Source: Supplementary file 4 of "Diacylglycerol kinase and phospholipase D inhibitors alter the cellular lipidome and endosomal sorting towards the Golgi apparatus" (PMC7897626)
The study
The authors treat cultured human cells with inhibitors of two lipid-modifying enzymes, diacylglycerol kinase (DGK) and phospholipase D (PLD), and study membrane lipids, endosomes and transport of the toxin ricin to the Golgi.

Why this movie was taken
To follow endosomes live under each treatment. Cells are hTERT-RPE1 (human retinal pigment epithelium) stably expressing GFP-WDFY2, an endosomal protein that labels the limiting membrane of endosomes. Three panels, left to right: DMSO (control), R I (R59022, DGK inhibitor, 10 µM) and CAY94 (CAY10594, PLD inhibitor, 10 µM). Imaging began after 1 h of treatment (Airyscan confocal). Colours show GFP intensity on the printed scale (300 to 9000: dark/grey low, blue then red high), not different markers. Each lower-left inset enlarges the boxed region. One frame every 2 s; the printed clock (min:s) runs 00:00 to 02:58, although the text says 2 min. Scale bar probably 10 µm, as in the matching figure.

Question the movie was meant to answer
How do the shape and behaviour of GFP-WDFY2-labelled endosomes over time compare between the three conditions?

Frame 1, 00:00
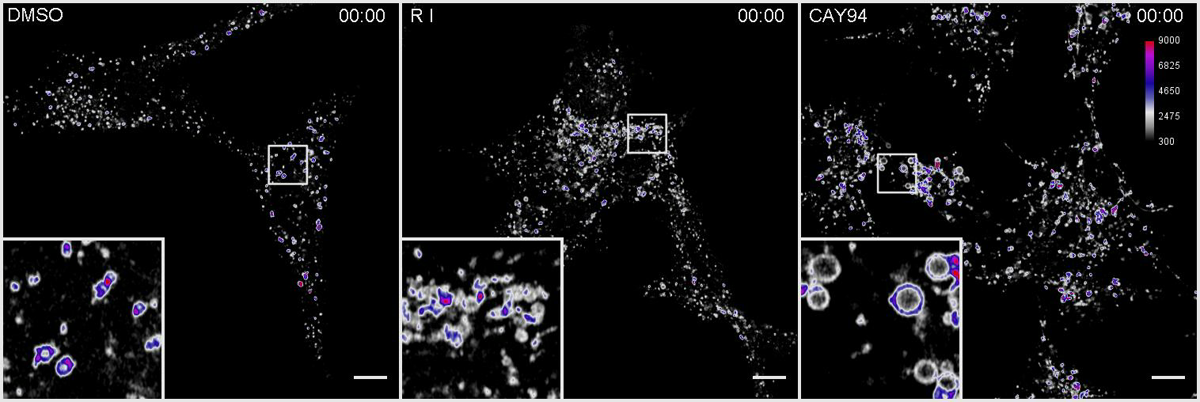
Endosomes in these epithelial cells receive internalised membrane and cargo, then sort it through tubules and carriers toward recycling, the Golgi or lysosomes. From other work, WDFY2 binds the endosomal lipid PI3P through its FYVE domain and is enriched near sorting tubules, so GFP-WDFY2 outlines the limiting membrane and leaves the lumen dark. DGK makes phosphatidic acid by phosphorylating diacylglycerol, and PLD makes it from phosphatidylcholine. Blocking either could alter membrane curvature, fission, fusion or motor recruitment, and DGK inhibition could also let diacylglycerol build up.

The drugs have already acted for an hour, so any difference here predates the movie. Control cells carry scattered, mostly small endosomes, some resolved as rings with WDFY2 concentrated in patches, perhaps sorting domains or tubule bases. In R59022 the boxed region is crowded with small, irregular or elongated profiles, which could be tubulated endosomes or just clustered vesicles. In CAY10594 some endosomes are swollen, smooth spheres about 2 µm across (if the bar is 10 µm), while many small ones remain; one has a WDFY2-rich point on its rim, and another abuts a bright cluster. Excess fusion, reduced membrane removal or fluid accumulation could each explain the swelling. One frame of a few cells cannot separate these from cell-to-cell variation.

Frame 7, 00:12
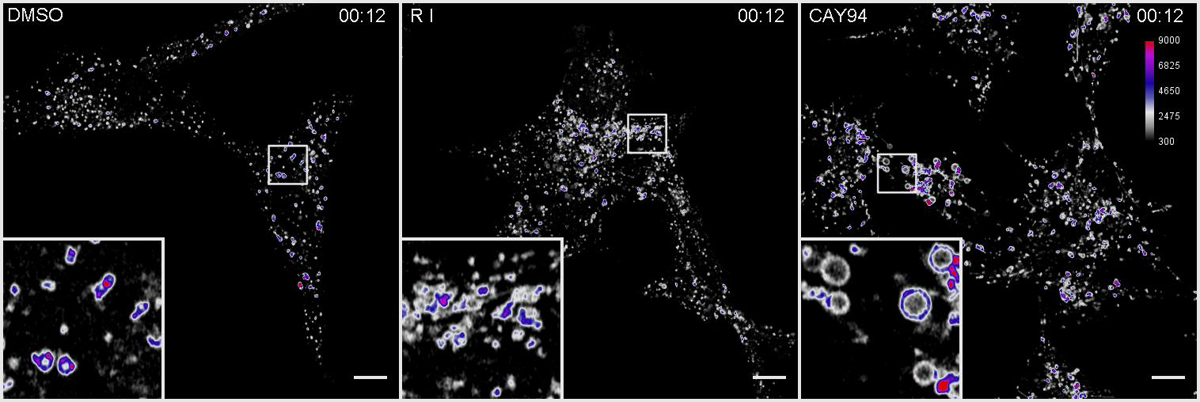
Over these 12 seconds the swollen CAY10594 endosomes behave as stable compartments: the same large rings persist at nearly constant diameter and drift only slightly, with no clear fusion or splitting. This fits enlargement that built up during the earlier hour, though slow growth could escape so short a window. The WDFY2-rich point on the central endosome flattens into an even rim within a few seconds. It could have been a small bud or tubule that retracted, detached or left the focal plane, or a neighbouring vesicle that moved off, so a lasting sorting domain now looks less likely.

Around these slow spheres, small carriers are still mobile. Some shift by a micrometre or more between frames, and one briefly stretches into a streak, probably pulled by microtubule motors. Transport therefore has not stopped under PLD inhibition.

Control endosomes mostly jiggle in place and keep their patchy rims. The R59022 cluster rearranges continually, too densely to tell tubules from vesicles passing one another.

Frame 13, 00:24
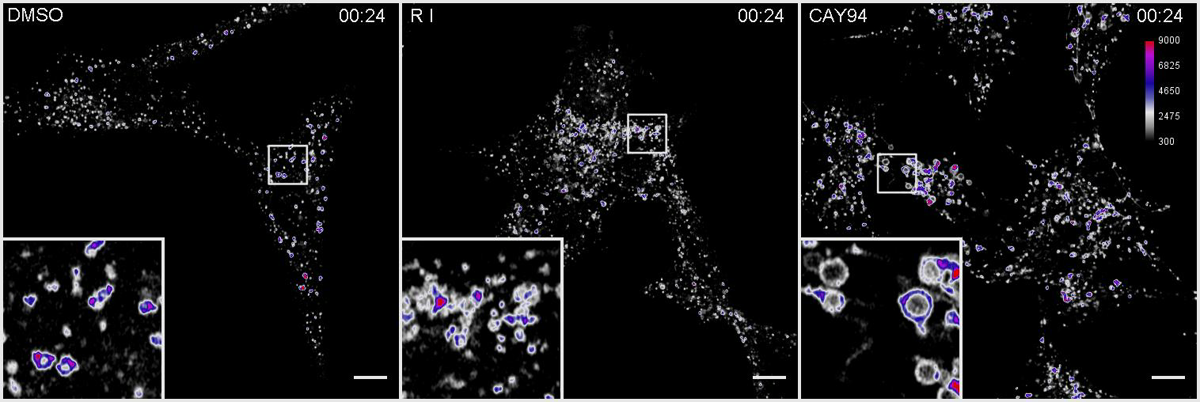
The swollen CAY10594 endosomes can still form local membrane domains and deform. The central sphere keeps its diameter, but from about 00:16 WDFY2 gathers in a patch on one side. From 00:20 a separate point emerges beneath it, lengthening to a narrow projection just under 1 µm long by 00:24. Its progressive growth and continuity with the rim suggest a tubule, probably drawn out by a microtubule motor or shaped by sorting proteins, though a docked vesicle remains possible. No scission is visible. The even rim noted earlier was therefore only a pause, and short-lived, recurring sorting domains now seem plausible. PLD inhibition has not abolished membrane deformation, but slow or failed release could still contribute to swelling.

A smaller neighbouring sphere remains in contact with WDFY2-rich vesicles while bright patches shift around its rim, without clear fusion.

Control ring endosomes persist with patchy rims. In R59022, the cluster loosens slightly into small separate profiles, so crowded vesicles explain at least part of it.

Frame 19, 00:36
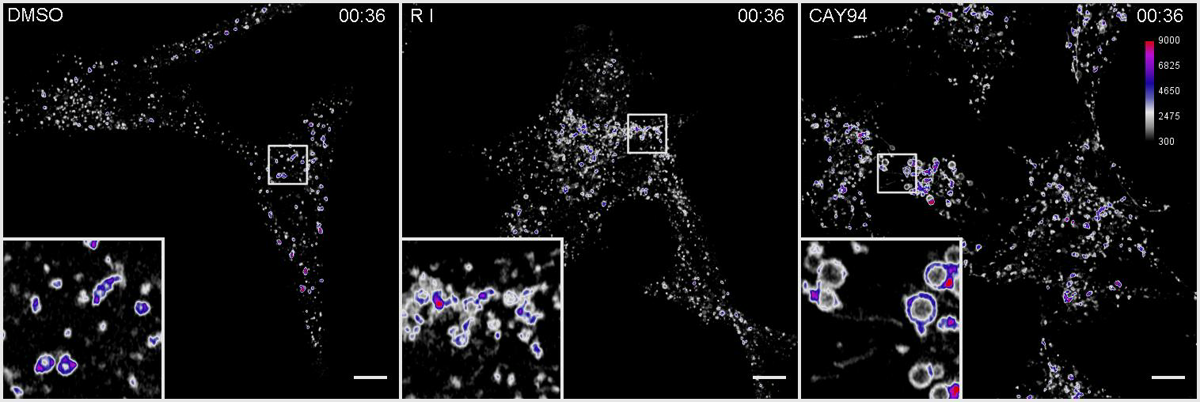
Swollen CAY10594 endosomes keep a tubule-like extension without releasing it. The central sphere's projection stays joined to the rim for the full 12 s, thickening, then tapering and ending slightly shorter, with no detached carrier visible. This persistence favours a tubule over a chance vesicle contact, and slow scission is possible, though 12 s is too short to show a block.

Nearby, very faint WDFY2-positive threads appear. One briefly looks branched at 00:34, then spans several micrometres between two swollen endosomes by 00:36. It is probably a fine membrane tubule drawn along microtubules, dim because it is so thin; neither end is clearly continuous with a sphere. PLD inhibition therefore leaves tubulation possible. The neighbouring sphere's rim brightens while WDFY2-rich vesicles shift around it, suggesting membrane exchange or simply a focus change.

Control endosomes also deform: two adjacent profiles become an elongated chain or tubule, so elongation is not drug-specific. The R59022 cluster reshuffles but stays small and crowded, without swollen spheres.

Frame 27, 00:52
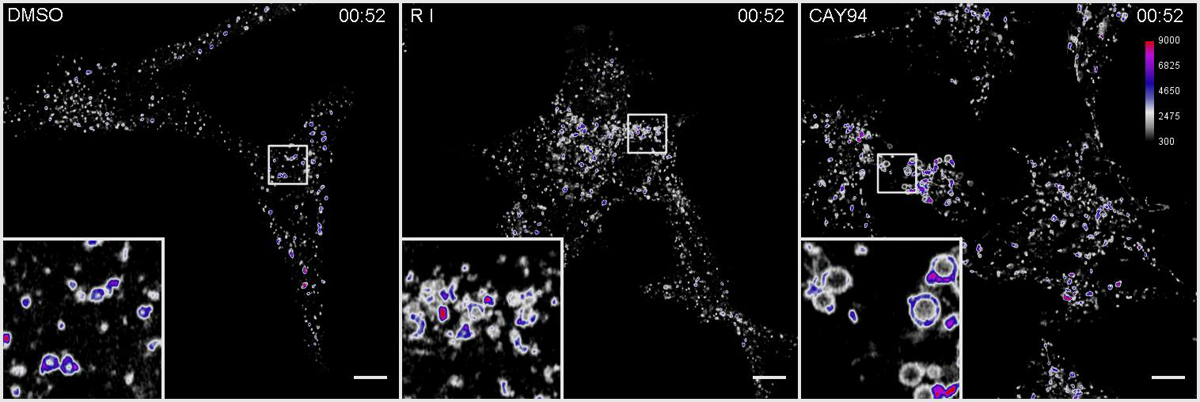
Control endosomes can probably release a drawn-out tubule within seconds. The elongated cluster seen earlier sends out a thin, WDFY2-positive tubule by 00:44, which stays extended at roughly 2 to 3 µm through 00:50. At 00:52 its outer part survives as a separate piece about 1 µm beyond the cluster, so scission is likelier than retraction, probably after a motor drew the tubule out.

In R59022, a WDFY2-rich body pinches into two by 00:44, is rejoined by a narrow bridge at 00:46, then parts again by 00:50. The bridge suggests a stretched membrane neck, though two vesicles touching in the crowd would look similar. Membrane remodelling therefore continues under DGK inhibition.

In CAY10594, a WDFY2-positive vesicle runs about 4 µm from near the lower sphere to the smaller of two touching rings between 00:36 and 00:40. Its pace, close to 1 µm/s, fits a microtubule motor. A faint strand joins it to the ring until 00:44, and from 00:46 it stands apart, so it probably docked briefly without fusing. A fine thread near the lower sphere reaches 4 to 5 µm around 00:44–00:46, then fades. The central sphere's projection dwindles by 00:50, while WDFY2 gathers on the opposite side at 00:44 and shifts along the rim as a lasting point. No sphere shrinks or clearly fuses.

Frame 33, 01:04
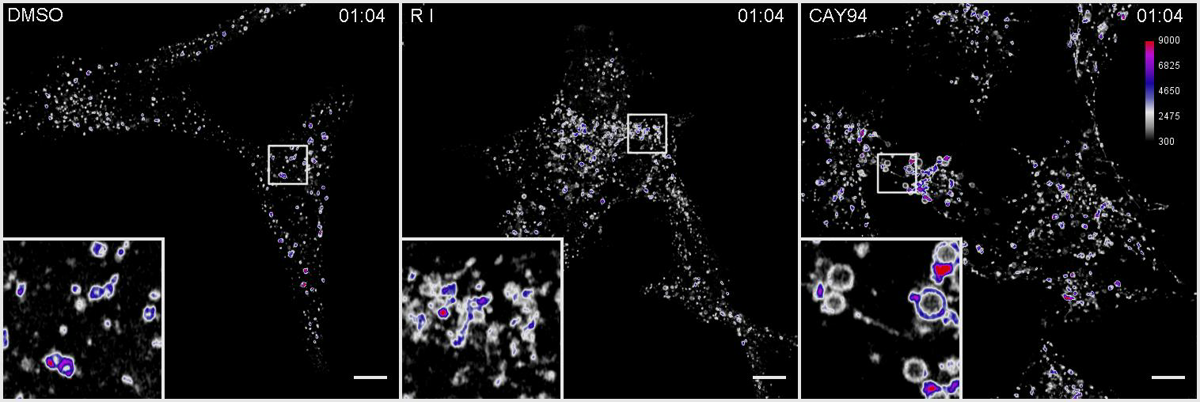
Under PLD inhibition, small endosomes can still extend long, thin membrane tubules. In CAY10594, the small WDFY2-positive vesicle that had run in toward the smaller ring, and now stands apart from it, grows a short tail at 00:56, looks compact at 00:58, then by 01:00 bears a fine thread, the whole reaching nearly 4 µm by 01:04. A microtubule motor probably pulled it out. It reaches toward faint membrane near the central sphere, but continuity is unclear, so it need not carry material between them.

The central sphere keeps one WDFY2-rich domain on its rim. It is a pointed bud at 00:54–00:56, dwindles to a small bump around 01:00–01:02, then swells into a knob at the same place by 01:04. A lasting sorting domain that waxes and wanes fits this better than repeated new ones, though docking vesicles could look similar; no release is visible. A compact WDFY2-rich body stays against the upper sphere, changing shape without clear fusion, and neither sphere changes size noticeably.

Two control rings press closer together, still apparently with separate lumens. In R59022, the small profiles keep regrouping, some into an elongated chain or tubule, without swelling.

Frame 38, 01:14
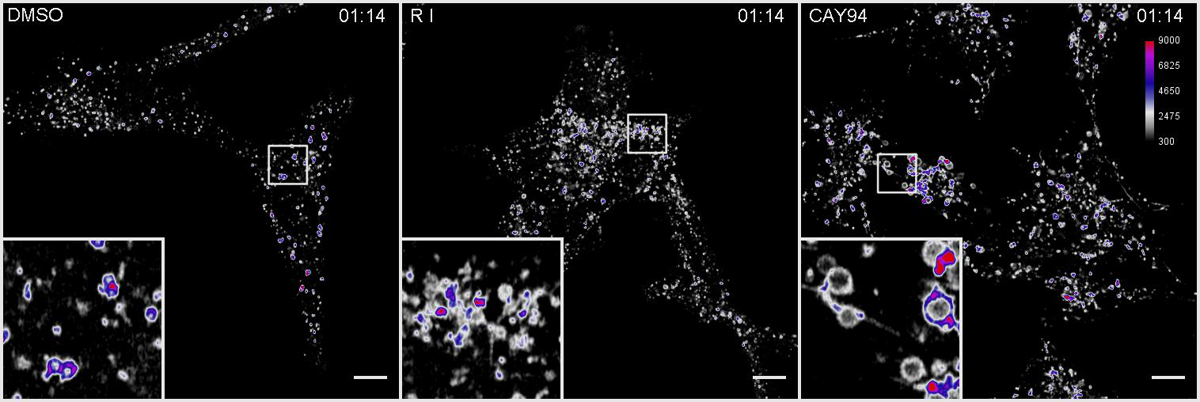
Control endosomes can switch from a chain to a compact body within seconds. One small endosome joins the chain by 01:06, and another approaches from the opposite side, meeting it by 01:10. The assembly then gathers into a rounded body by 01:12, with a WDFY2-rich patch by 01:14. Docking followed by homotypic fusion could do this, but tight clustering or tubule retraction would look similar. The neighbouring paired rings still keep separate lumens after prolonged contact, so touching alone does not mean fusion.

In CAY10594, the smaller of the two touching rings meets the vesicle that carries the fine thread. A gap still separates them at 01:06. By 01:08 the ring has moved nearly 1 µm and touches the vesicle, and the WDFY2 signal stays continuous between them through 01:14. Docking or fusion could both do this; if the membranes joined, the thread would now draw on the ring. It ends somewhat shorter, without clear scission.

The central sphere's knob slides about 1 µm along the rim, so the domain drifts in the membrane or the endosome turns. From 01:06 a second WDFY2 patch brightens where the sphere meets a WDFY2-rich neighbour. The sphere's diameter hardly changes. R59022 endosomes keep regrouping without swelling.

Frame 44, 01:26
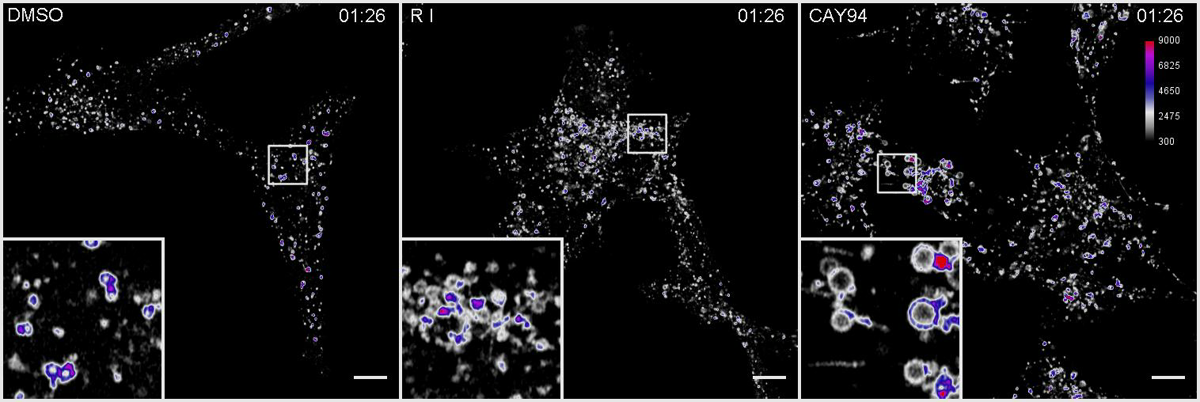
Under PLD inhibition, a fine WDFY2-positive tubule probably breaks free at a swollen endosome. In CAY10594, a thread appears at the edge of the lower sphere by 01:16 and lengthens to roughly 4 µm by 01:22, still abutting the sphere. At 01:24 a gap of about 2 µm has opened between them, widening to nearly 3 µm by 01:26, while the far end has been travelling at up to about 0.9 µm/s, a pace that fits a microtubule motor. Scission is the simplest reading, though the thread may have come from a neighbouring endosome and only passed beneath the sphere.

The older thread on the smaller ring instead shortens gradually after 01:20 to a stub, while WDFY2 moves outward from the ring into a thicker neck. Retraction seems likeliest, though its tip may have left focus. The central sphere's sliding domain reaches the side facing its neighbours and begins to stretch outward, while the second patch loosens from the body it touched. The sphere keeps its diameter, so these changes do not visibly shrink it.

The control body that rounded up re-elongates by 01:18 and stays so, making fusion at 01:12 less likely than reversible clustering or tubule retraction. R59022 endosomes keep regrouping, some as tiny rings.

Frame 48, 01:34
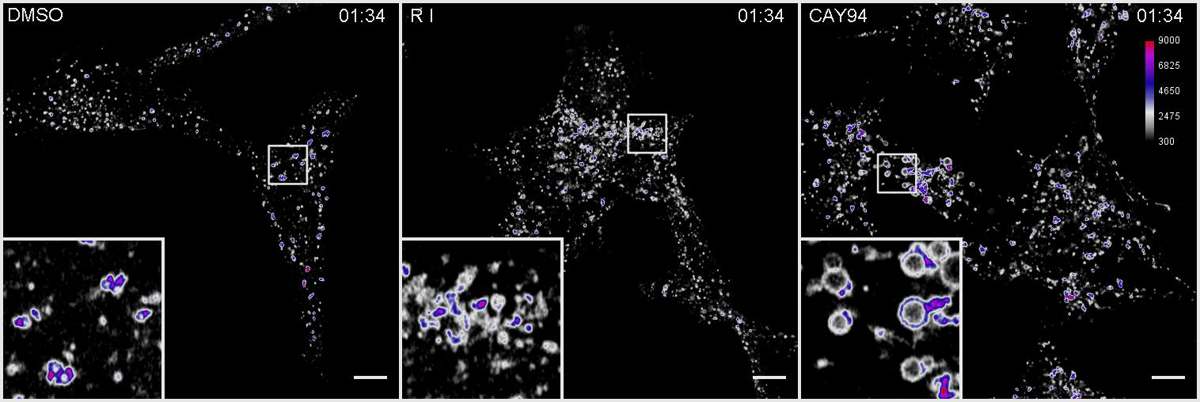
Contacts between swollen endosomes and carriers are reversible under PLD inhibition. In CAY10594, the WDFY2-rich neck on the smaller ring moves outward toward the vesicle it touched at 01:08, and their link thins by 01:28. Only a faint strand joins them at 01:32, and by 01:34 a clear gap separates the ring from the carrier, which trails fine membrane about 3 µm from the ring's centre. My earlier reading of retraction is therefore incomplete: the carrier has left, perhaps taking the neck's membrane, probably helped by motor pulling. Because it arrived as a separate vesicle, this may be undocking after a brief contact rather than scission of a new carrier. The ring keeps its size and also parts from the neighbouring ring, so their contact was not fusion.

The detached thread near the lower sphere shortens steadily as its trailing end catches up with the leading one, down to a compact body by 01:32–01:34. A tubule recoiling after being cut would do this. The central sphere's sliding domain, now well over a third of the way round the rim from its 01:04 position, lengthens into a thick, WDFY2-rich projection nearly 2 µm long, still attached.

Control clusters again compact and re-elongate; R59022 endosomes only regroup.

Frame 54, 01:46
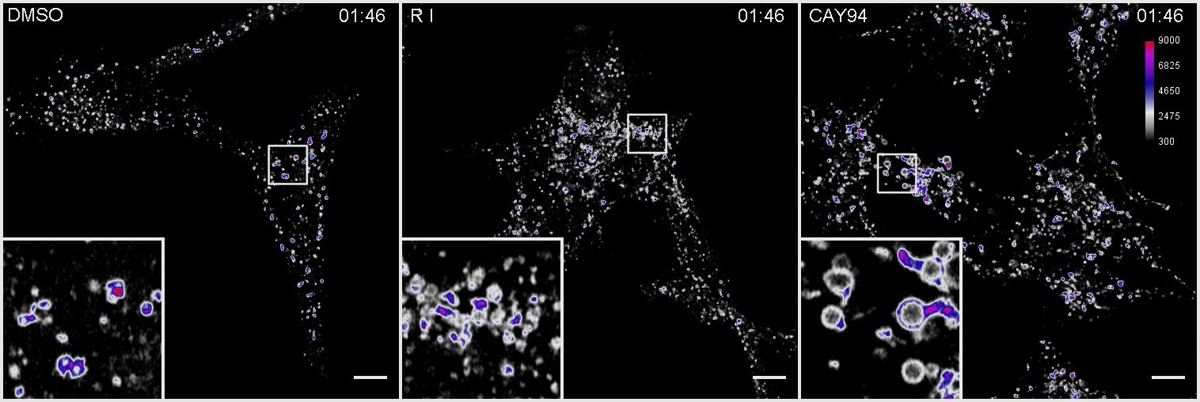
Swollen endosomes under PLD inhibition can still gather membrane into a sorting-like domain and pull it out. In CAY10594, the upper sphere collects WDFY2 along the rim facing away from its neighbours by 01:38, buds there by 01:40 and forms a WDFY2-rich knob by 01:42. This stretches into a thick projection about 2 µm long by 01:46, while the sphere's own rim dims. WDFY2-bearing membrane probably moved from rim to tubule, perhaps under motor pull, though an abutting endosome or a focus shift could contribute.

The central sphere's projection bends to meet a WDFY2-rich body, parts from it at 01:42, then looks continuous again by 01:46. That suggests a neighbouring endosome or a fluctuating thin neck, not completed release. The carrier that parted from the smaller ring stays apart; its trailing thread fades by 01:46. The smaller and larger rings each form a pointed, WDFY2-rich bud, the larger ring's pointing toward that carrier, and neither large sphere visibly shrinks.

Control clusters compact again, and R59022 endosomes regroup without swelling.

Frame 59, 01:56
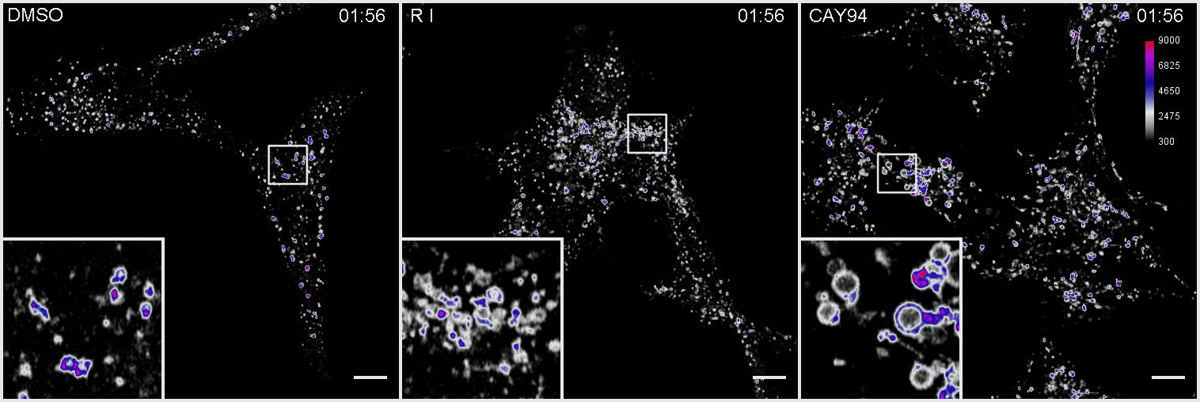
Tension on a drawn-out endosomal tubule can fail before scission, returning the membrane to its parent. In CAY10594, the upper sphere's thick projection stays extended to 01:50, bends at its base by 01:52, and curls over the rim by 01:54. By 01:56 it is a compact WDFY2-rich mass against the sphere. A motor probably let go and the tubule recoiled; it may yet be reabsorbed, or it may have been cut while staying in contact. Such failed release would return membrane and could help keep endosomes large, but one event does not show that PLD inhibition causes it.

The central sphere's projection remains attached but separates from the WDFY2-rich body beyond it between 01:50 and 01:54, then nearly touches it again. A neighbouring endosome is now the likelier reading. The smaller rings keep their pointed buds, while the detached carrier becomes beaded beside a faint thread.

In the control, a compact endosome stretches into a dumbbell by 01:54 and by 01:56 is two bodies with a clear gap, so fission or the parting of two clustered endosomes also happens without inhibitor. The paired rings nearby still keep two lumens despite their long contact. R59022 endosomes keep regrouping without swelling.

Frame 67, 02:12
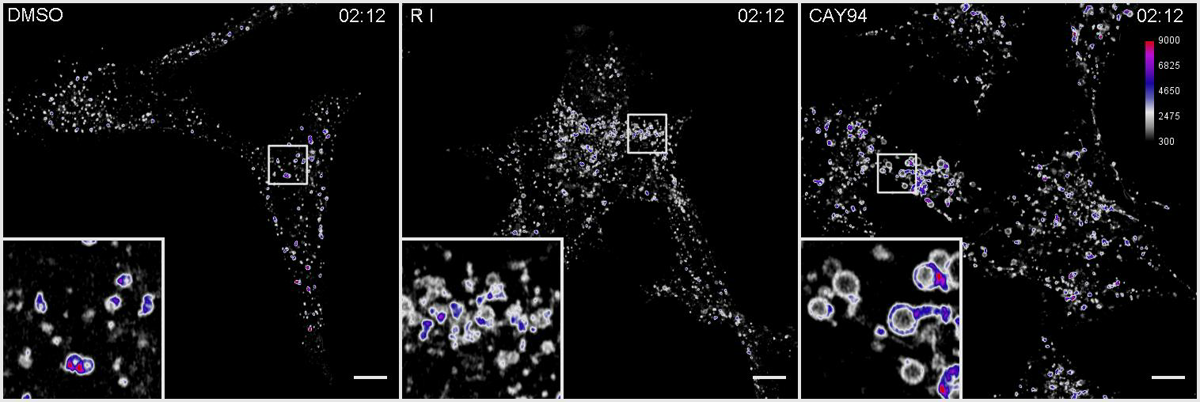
Endosomal tubules under PLD inhibition can reach out, touch another compartment and pull back. In CAY10594, the larger ring's bud grows a fine thread by 01:58. It reaches the carrier that had parted from the smaller ring by 02:02, spanning about 3 µm, while the smaller ring itself stays unconnected. The thread looks interrupted near the bud at 02:04, continuous at 02:06, and then shrinks to a short tail by 02:12, leaving the carrier apart. A second endosome reaching the same carrier suggests that both use one microtubule route, or that the carrier makes brief contacts in turn. Whether membrane or cargo passes between them cannot be seen.

The upper sphere's recoiled WDFY2-rich mass slides around its surface without leaving. From 02:06 to 02:12 the mass shrinks and dims as the rim regains WDFY2, favouring reabsorption, though a cut vesicle rolling over the sphere remains possible. The central sphere keeps its projection and size.

The two control bodies that parted touch at 02:04 and separate again by 02:06, while the paired rings keep their two lumens. R59022 endosomes still only regroup.

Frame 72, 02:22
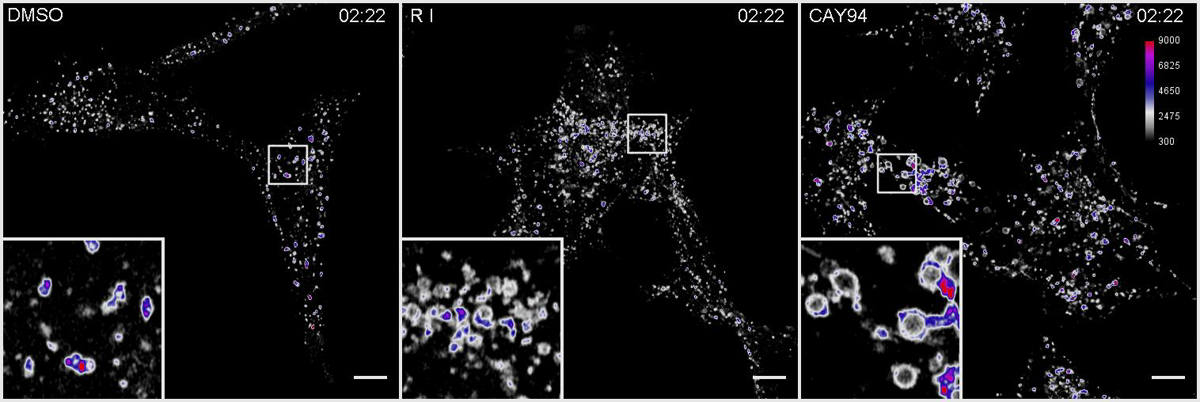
Swollen endosomes under PLD inhibition can rebuild a sorting-like domain soon after a tubule recoils. In CAY10594, the upper sphere's WDFY2-rich mass flattens into a crescent along the rim at 02:14, gathers toward the central sphere by 02:16, then enlarges and brightens into a knob that stretches outward by 02:22. The reabsorption I favoured at 02:12 therefore looks at best partial: membrane may have re-formed a domain or never fully left it, though an attached neighbouring endosome or a focus shift could also explain this.

The central sphere's projection narrows and bends at 02:16–02:18, then thickens again while meeting the WDFY2-rich body beyond it. It shows no clear scission, and a small point appears on the sphere's opposite side. Neither sphere visibly shrinks.

The larger ring keeps a short bud, its end brightening by 02:20, without regrowing its thread, and the smaller ring keeps a WDFY2 patch of its own. From 02:18 another fine thread slides in from beyond the two rings. Control paired rings keep both lumens, while a nearby cluster elongates. R59022 endosomes regroup, some as small rings, without comparable swelling.

